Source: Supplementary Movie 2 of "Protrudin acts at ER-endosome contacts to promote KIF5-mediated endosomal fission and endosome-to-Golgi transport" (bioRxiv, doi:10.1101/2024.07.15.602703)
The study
The authors reduce the level of protrudin, a membrane protein of the endoplasmic reticulum, in cultured human cells and examine early sorting endosomes and the transport tubules that form from them.

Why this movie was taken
It is one of a set of three live recordings comparing a scrambled-guide control (Movie 1) with two protrudin-targeting guides (Movies 2 and 3). This one shows MRC5 human fibroblasts with CRISPRi silencing of protrudin by guide SG1i. The cells stably express GFP-SNX1 (green), a sorting nexin that marks endosomal tubules carrying cargo from endosomes towards the Golgi; low-to-medium expressers were selected. Single panel, one colour, no labels, clock or scale bar seen in the frames supplied. Widefield microscopy at 37 °C, deconvolved, one image every 0.5 s for a stated 85-90 s, rendered at 30 frames per second. The file has about 140 frames, so the exact span shown is unsure.

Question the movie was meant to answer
How do GFP-SNX1-labelled endosomes and any tubules arising from them behave over time when protrudin is depleted?

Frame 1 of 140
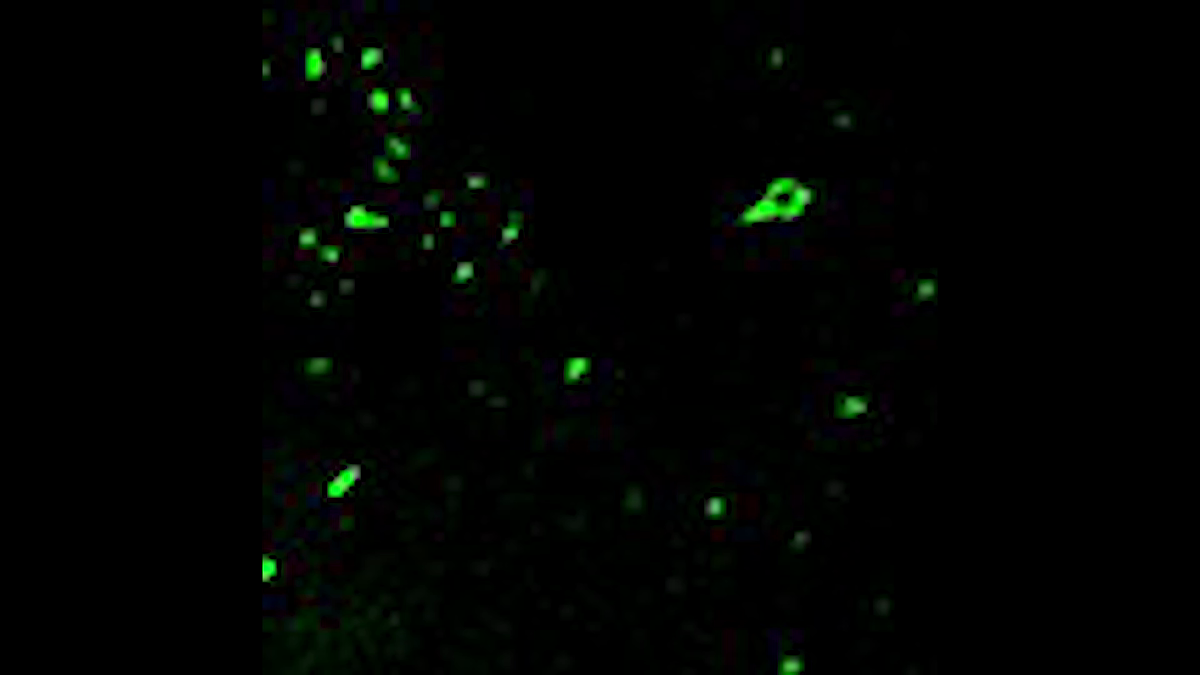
SNX1 coats parts of the early sorting endosome where cargo is selected for return toward the Golgi. Its PX domain binds phosphoinositides such as PI3P, and its BAR domain senses and helps impose curvature, so SNX1 with its partner sorting nexins draws membrane into narrow tubules. In other work, motors pull these tubules along microtubules, and contacts with the endoplasmic reticulum help cut them free, with the microtubule-severing enzyme spastin promoting fission. Protrudin, an ER membrane protein that binds PI3P, Rab7, kinesin-1 and spastin, is well placed to act at such contacts. Silencing it tests whether tubules still form, move and detach normally; a fission defect should leave them longer or attached for longer.

In this fibroblast, most GFP-SNX1 sits on separate compact endosomes, more densely gathered in one region and sparse elsewhere. One larger endosome carries SNX1 around a dark lumen, with a short tapering extension from one side, probably an emerging or retained tubule, although a second endosome pressed against it could look similar. A few others are elongated or have a short tail. A single frame cannot show whether these extensions are growing, stable or about to break, and without the control it cannot reveal an effect of protrudin loss.

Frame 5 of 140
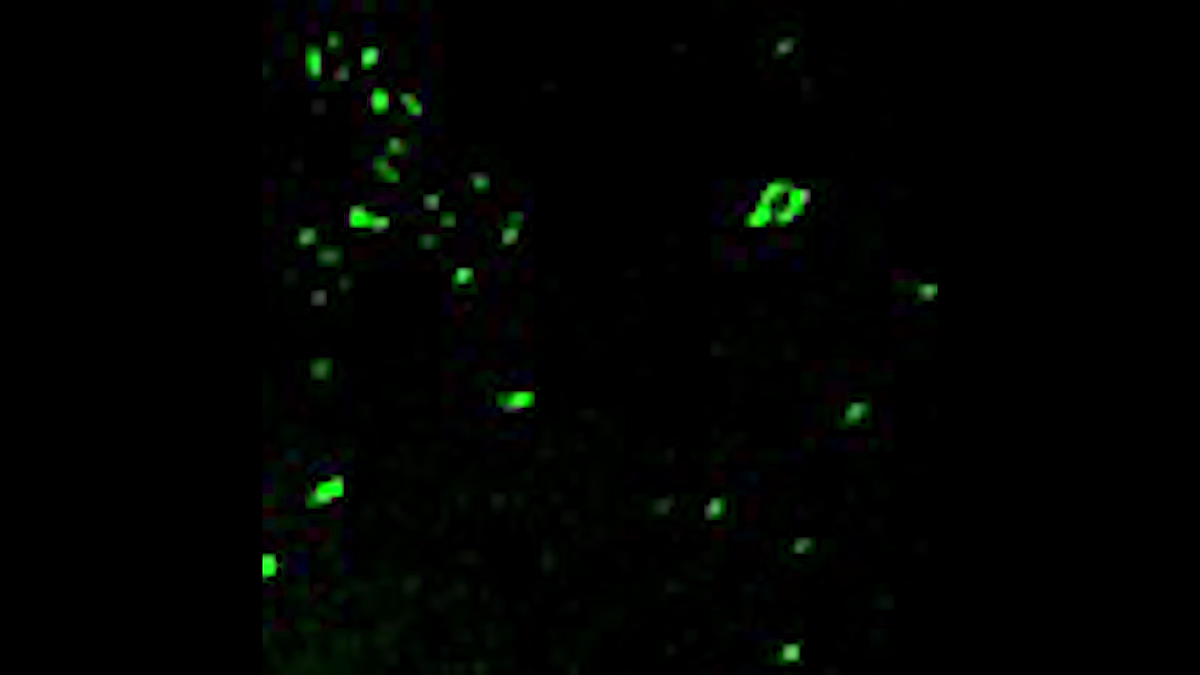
Over these few frames, roughly two seconds if each is one acquisition, one endosome switches from local jitter to directed transport while most of its neighbours only jiggle. The isolated endosome beside the crowded region moves the same general way in every frame, slowing briefly midway, and by the end is drawn out along its path. This is probably motor-driven movement on a microtubule, with pulling or blur during exposure accounting for the stretch. The elongated endosome near the cluster's far side creeps along its own long axis, more slowly.

The large endosome with the dark lumen loses the tip of its tapering extension almost at once, then keeps a short, blunt stub. Retraction is the simplest reading: no detached SNX1-positive piece appears nearby, though a small fragment could have left focus. That extension was therefore at least partly dynamic, whereas the short tail on an endosome within the cluster persists. Protrudin-depleted endosomes here can still move; too little time has passed to judge tubule fission.

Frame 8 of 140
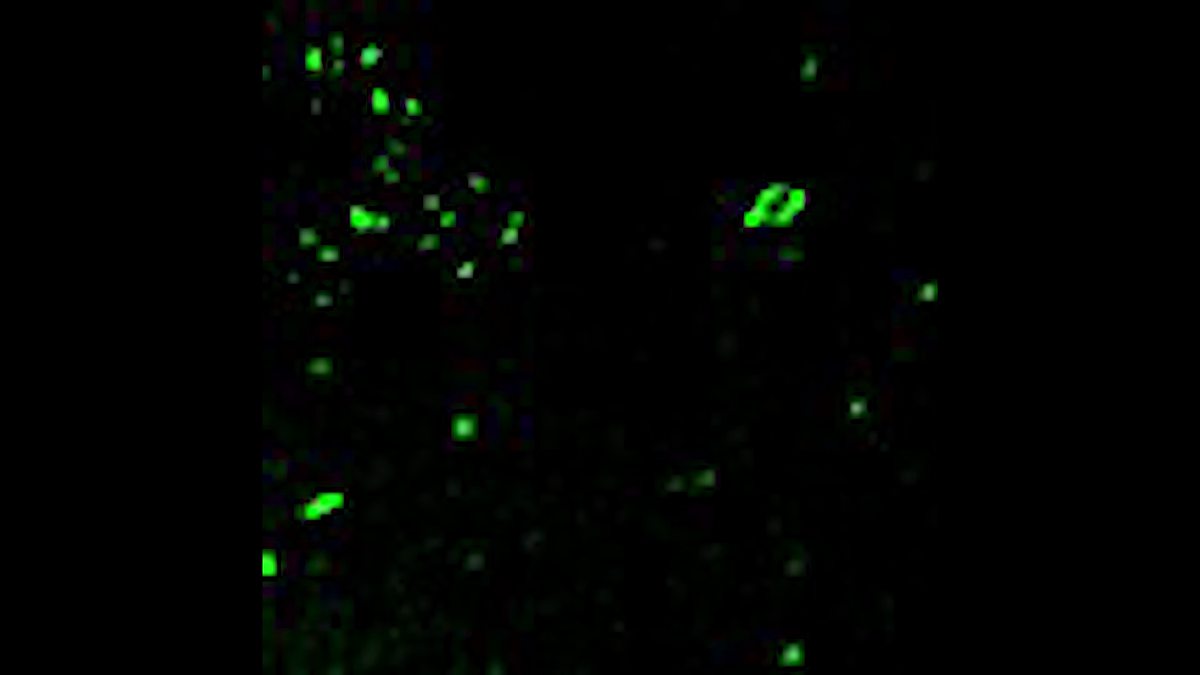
The moving endosome finishes its run and stops, so its transport comes in bursts. It covers most of the remaining distance by the middle of the interval, dim and smeared while travelling, then regains brightness as a compact spot and stays put. That rounding suggests its earlier stretch came from the movement itself, through motor pulling or blur during exposure, rather than from a lasting tubule. Its motors probably detached, stalled or met opposing motors. In the last step the small endosome beyond the large one makes a similar jump after barely moving, if it is the same endosome.

The large endosome keeps its blunt stub with no clear regrowth or release, and the tailed endosome in the cluster keeps its tail, which now looks more beaded. A narrowing neck or a separate neighbour could explain that, so I would not call fission. The elongated endosome stays long while drifting partly across its long axis, which weakens my earlier view that it was simply moving lengthwise along a track.

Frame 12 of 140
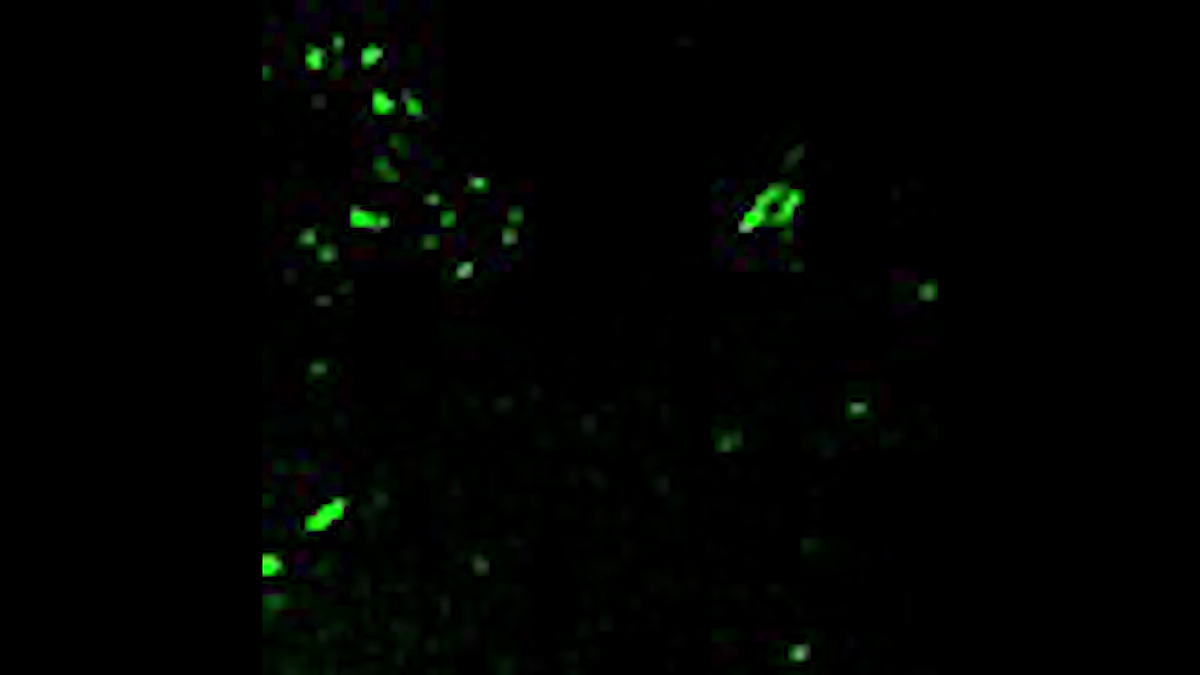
Transport resumes, so the isolated endosome's stop was a pause rather than the end of its run. It holds still for about a frame, edges away, then shoots toward the elongated endosome as a dim streak. By the last frame it is gone from its path; only a very faint spot lies beside the elongated endosome, so it probably left focus or kept moving, and I would not call fusion. A burst this abrupt fits motors re-engaging a microtubule, since diffusion rarely carries an endosome so far in one direction.

The small endosome beyond the large one also moves in steps: a jump, a pause, then a stretched, dimmer run that brings it close to the large endosome's rim. Docking or simply passing by are both possible.

The large endosome's stub looks slightly longer and more pointed in the last two frames, perhaps early regrowth, though the change is near flicker. The tailed endosome keeps its tail, with no clear fission.

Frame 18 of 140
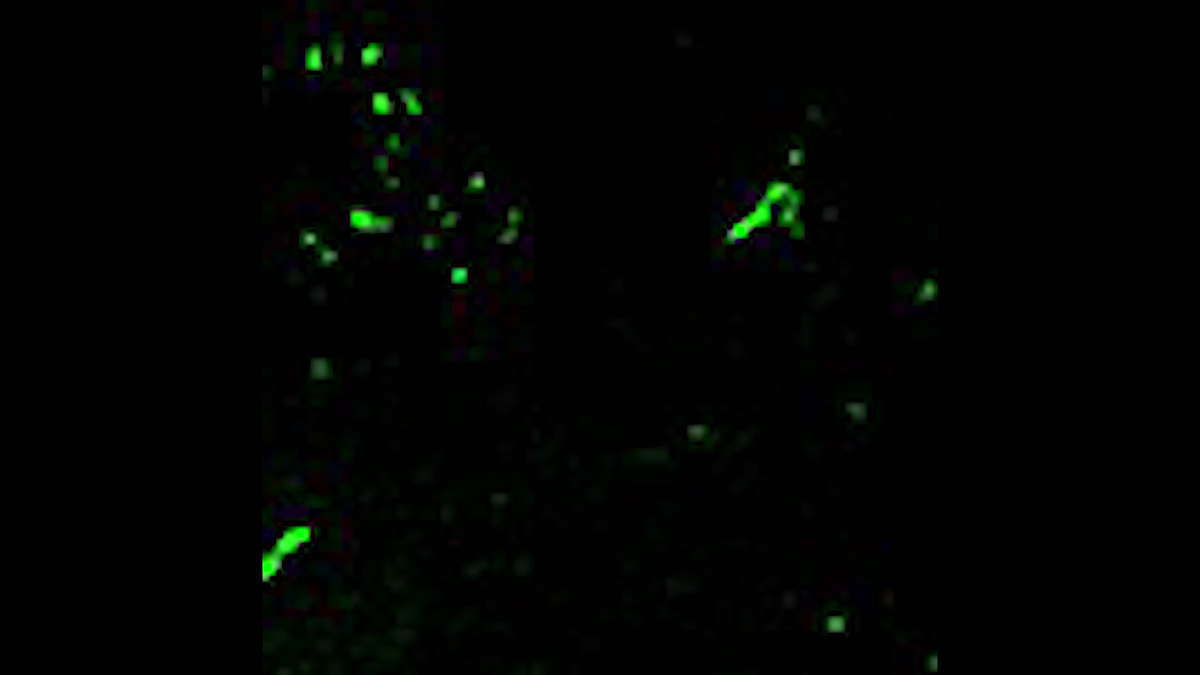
The large endosome is extending its SNX1-coated tubule again, which supports the regrowth I was unsure of last time. The stub lengthens steadily over the first four frames, then holds with only slight shortening and stays joined at its base. Pulling by a motor on a microtubule, with SNX1 stabilising the curved membrane, probably drives this. Regrowth on the same side as the lost extension suggests a persistent tubule-forming domain. By the last frame the SNX1 ring looks open on one side, from either membrane remodelling or tilting out of focus. A small spot beside the rim separates and seems to rejoin, so it could be a bud or a passing endosome.

The small endosome that approached the rim lingers beside it without merging. The elongated endosome now advances mainly lengthwise, jumping at the end to touch its stationary neighbour; overlap alone does not show fusion. No tubule clearly detaches, but a few seconds' attachment is not evidence of a fission defect.

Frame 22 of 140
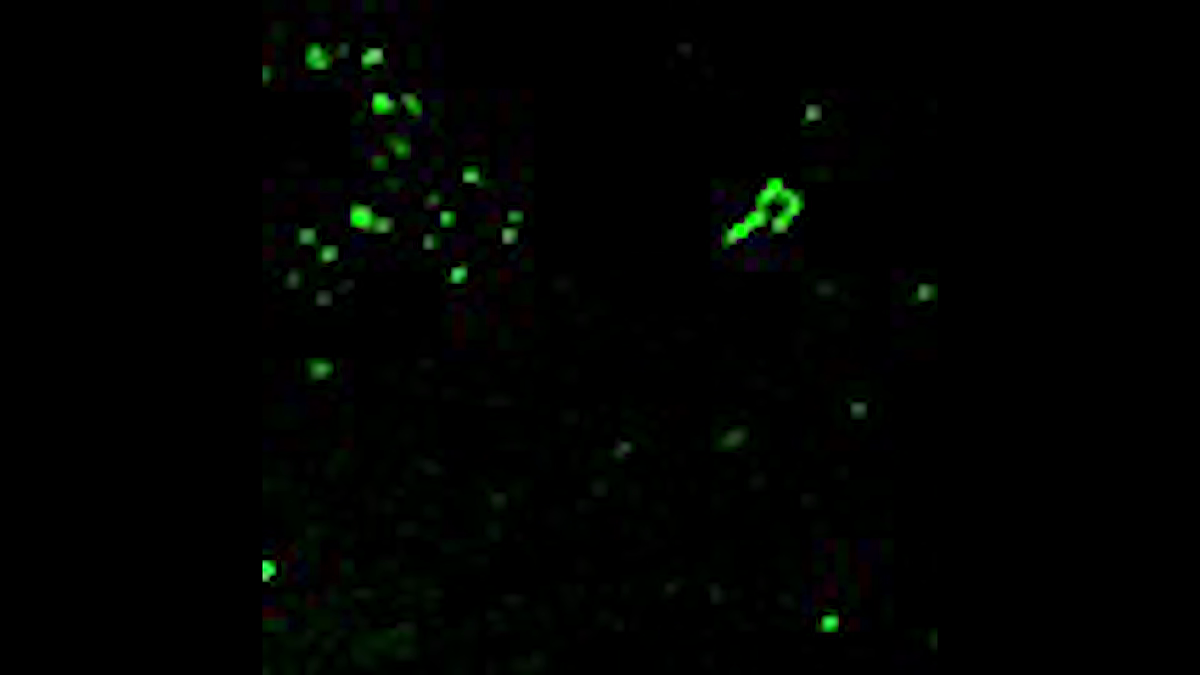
The large endosome keeps its SNX1 tubule attached throughout this interval, with length changing little, so regrowth has given way to a plateau. The tubule looks narrower and more beaded in the last frame, which could mean uneven SNX1 coating or local constriction, but no piece leaves it. The ring's outline keeps changing, closing and reopening between frames, so membrane movement or tilting explains the earlier gap as well as any lasting loss of coat.

The small endosome hovering by the rim stays separate until the last frame, when its spot is gone and the nearest rim bears a brighter bulge. This suggests docking, perhaps fusion, though overlap is possible. A second endosome farther out brightens in place, probably entering focus.

At the field's edge, the elongated endosome that had just met its neighbour slides on out of view along its own long axis, slowly and then quickly, until only a spot remains where the neighbour sat. Continued transport fits best. With the pair leaving view, neither fusion between them nor fission can be judged.

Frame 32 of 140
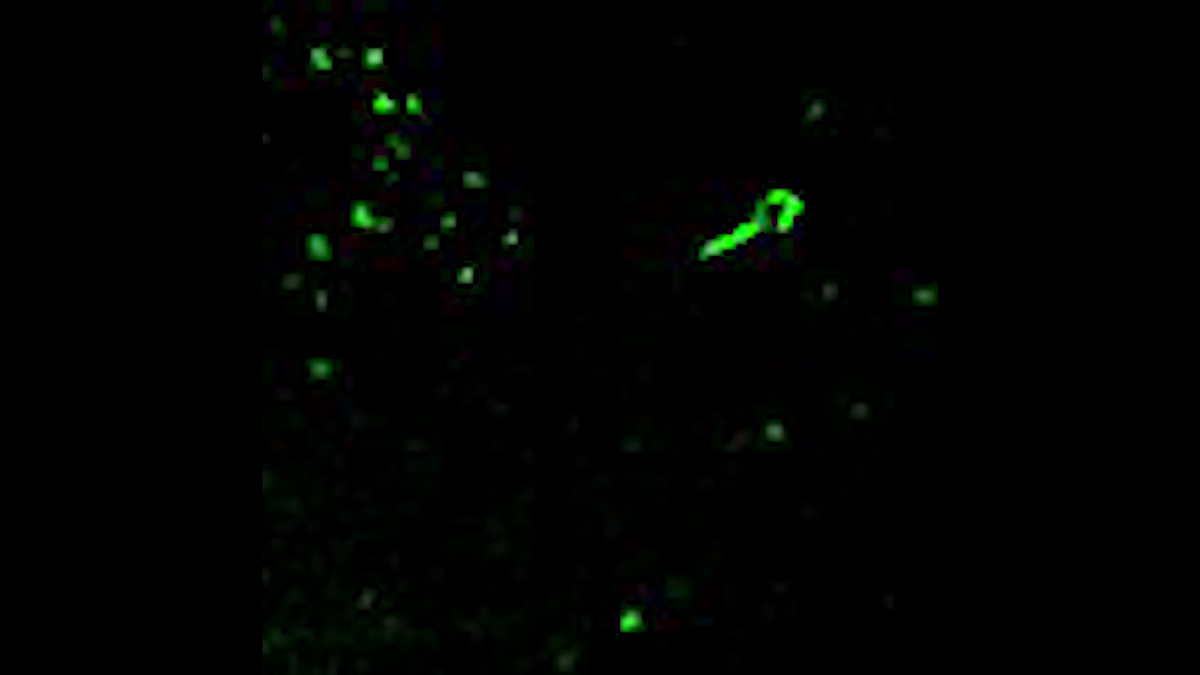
The large endosome's tubule is growing again, so its plateau was a pause. The SNX1 tubule holds its length at first, creeps outward in the middle of the interval, then takes its largest step in the last one, becoming longer and slimmer. A motor pulling the tip along a microtubule, with SNX1 coating the new membrane, probably drives this. In the last frame the coat dims where tubule meets ring. This could be a thinning neck, lower SNX1 density there or a shift in focus, but the two still look joined, so I would not call fission.

Far below it, a bright endosome rests, starts slowly, then makes a sustained run in one direction, stretched mid-run and compact again by the end, so long-range transport still works in this protrudin-depleted cell. In the cluster, two neighbouring endosomes converge into one larger spot, perhaps fusion or tethering. The spot left at the field's edge after the elongated endosome slid out disappears too, favouring exit from view.

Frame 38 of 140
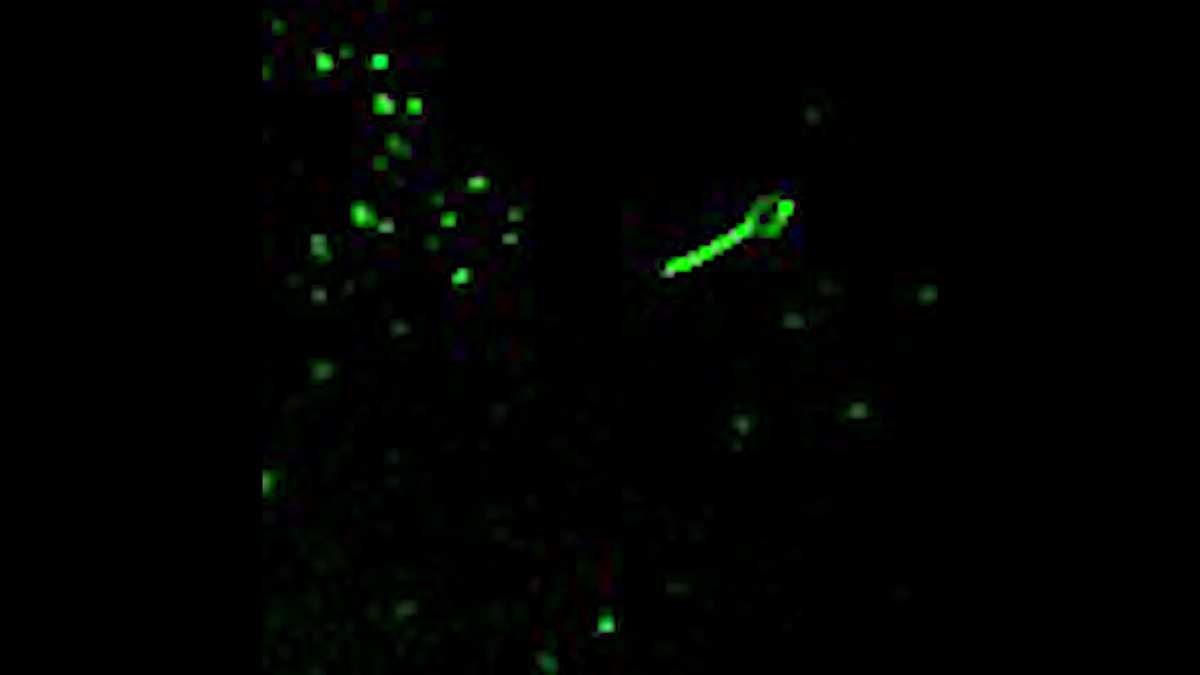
The large endosome keeps lengthening its SNX1 tubule, which advances in small steps with one brief pause and becomes noticeably longer and straighter without releasing a piece. The dim neck brightens again in the very next frame, so it was not the start of fission. A straight tubule growing at its tip suggests pulling along a microtubule. In the last two frames the ring narrows, draws out toward the tubule and dims except for a bright patch on its far rim. Tension or transfer of membrane into the tubule could explain this, though tilt or focus could too. Continued growth without a cut fits a fission defect, but needs the control.

At the field's edge, a small SNX1 spot appears beside a resting endosome, pauses, then runs inward as a streak. It may have budded off or simply passed by. The bright endosome at the bottom makes one more short move and then hovers, ending its run.

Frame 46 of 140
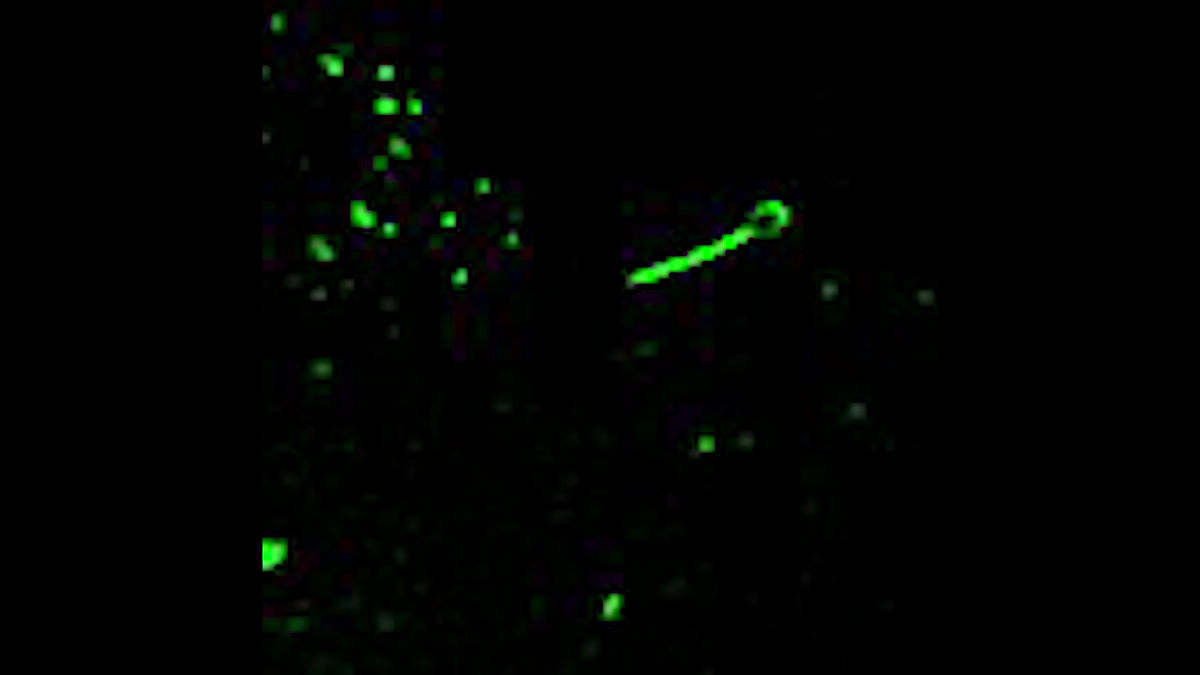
The large endosome keeps feeding membrane into its SNX1 tubule, which ends roughly a third longer than at the start of the interval. The tip pauses for about a frame, then advances in small steps without visible retraction, and the coat remains joined to the ring. Such one-way growth fits sustained pulling along a microtubule, with SNX1 stabilising the new membrane. The endosome body becomes rounder and the bright patch on its far rim spreads around the ring, so its drawn-out shape did not last and owed something to shifting SNX1 or rotation. The body's coat still dims modestly while the tubule's SNX1 signal rises by more than a third, so transfer from body to tubule remains plausible, helped by fresh SNX1 recruitment. Uncut growth over these few seconds fits delayed fission, but a normal tubule might also last this long.

Transport continues elsewhere. A dim endosome approaches beneath the tubule, pauses, then apparently runs as a streak in roughly the direction of tubule growth, perhaps on similarly oriented tracks. Another endosome below it shifts, then hovers. At the field's edge, a bright SNX1 endosome comes into view.

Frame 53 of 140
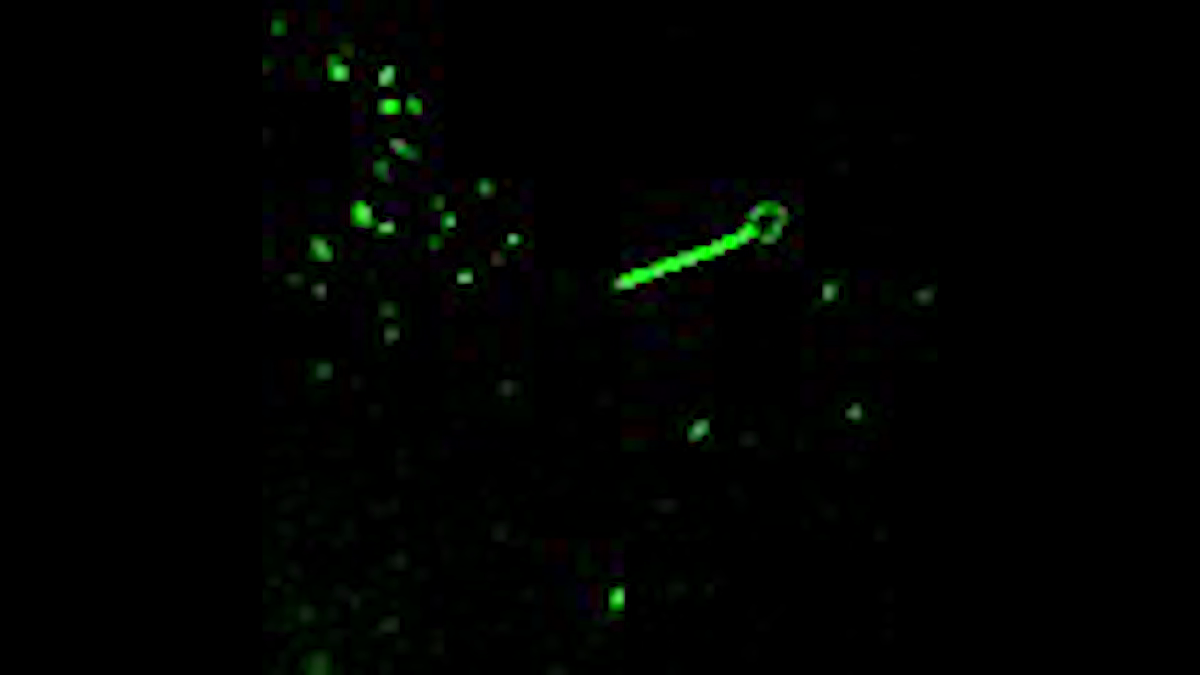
The large endosome keeps its SNX1 tubule attached and extends it by roughly another 10%, much more slowly than before: the tip creeps, nearly stalls in the middle, then steps outward in the last frame. Over the second half the ring's coat thins and dims, while the tubule stays bright and fairly even along its length. SNX1, perhaps with membrane, may be shifting from the body into the tubule, where its BAR domain favours high curvature, although tilt or defocus of the ring could look similar. No neck break or detached piece appears, so persistence without fission continues, still without the control for comparison.

Below the tubule, a small endosome drifts away for three frames, dims, then reverses and returns faster to slightly beyond its start. Opposing motors, such as kinesin and dynein, probably alternate on it. The bright endosome at the field's edge briefly shows a small adjoining bump, then leaves view, so budding cannot be distinguished from a neighbour.

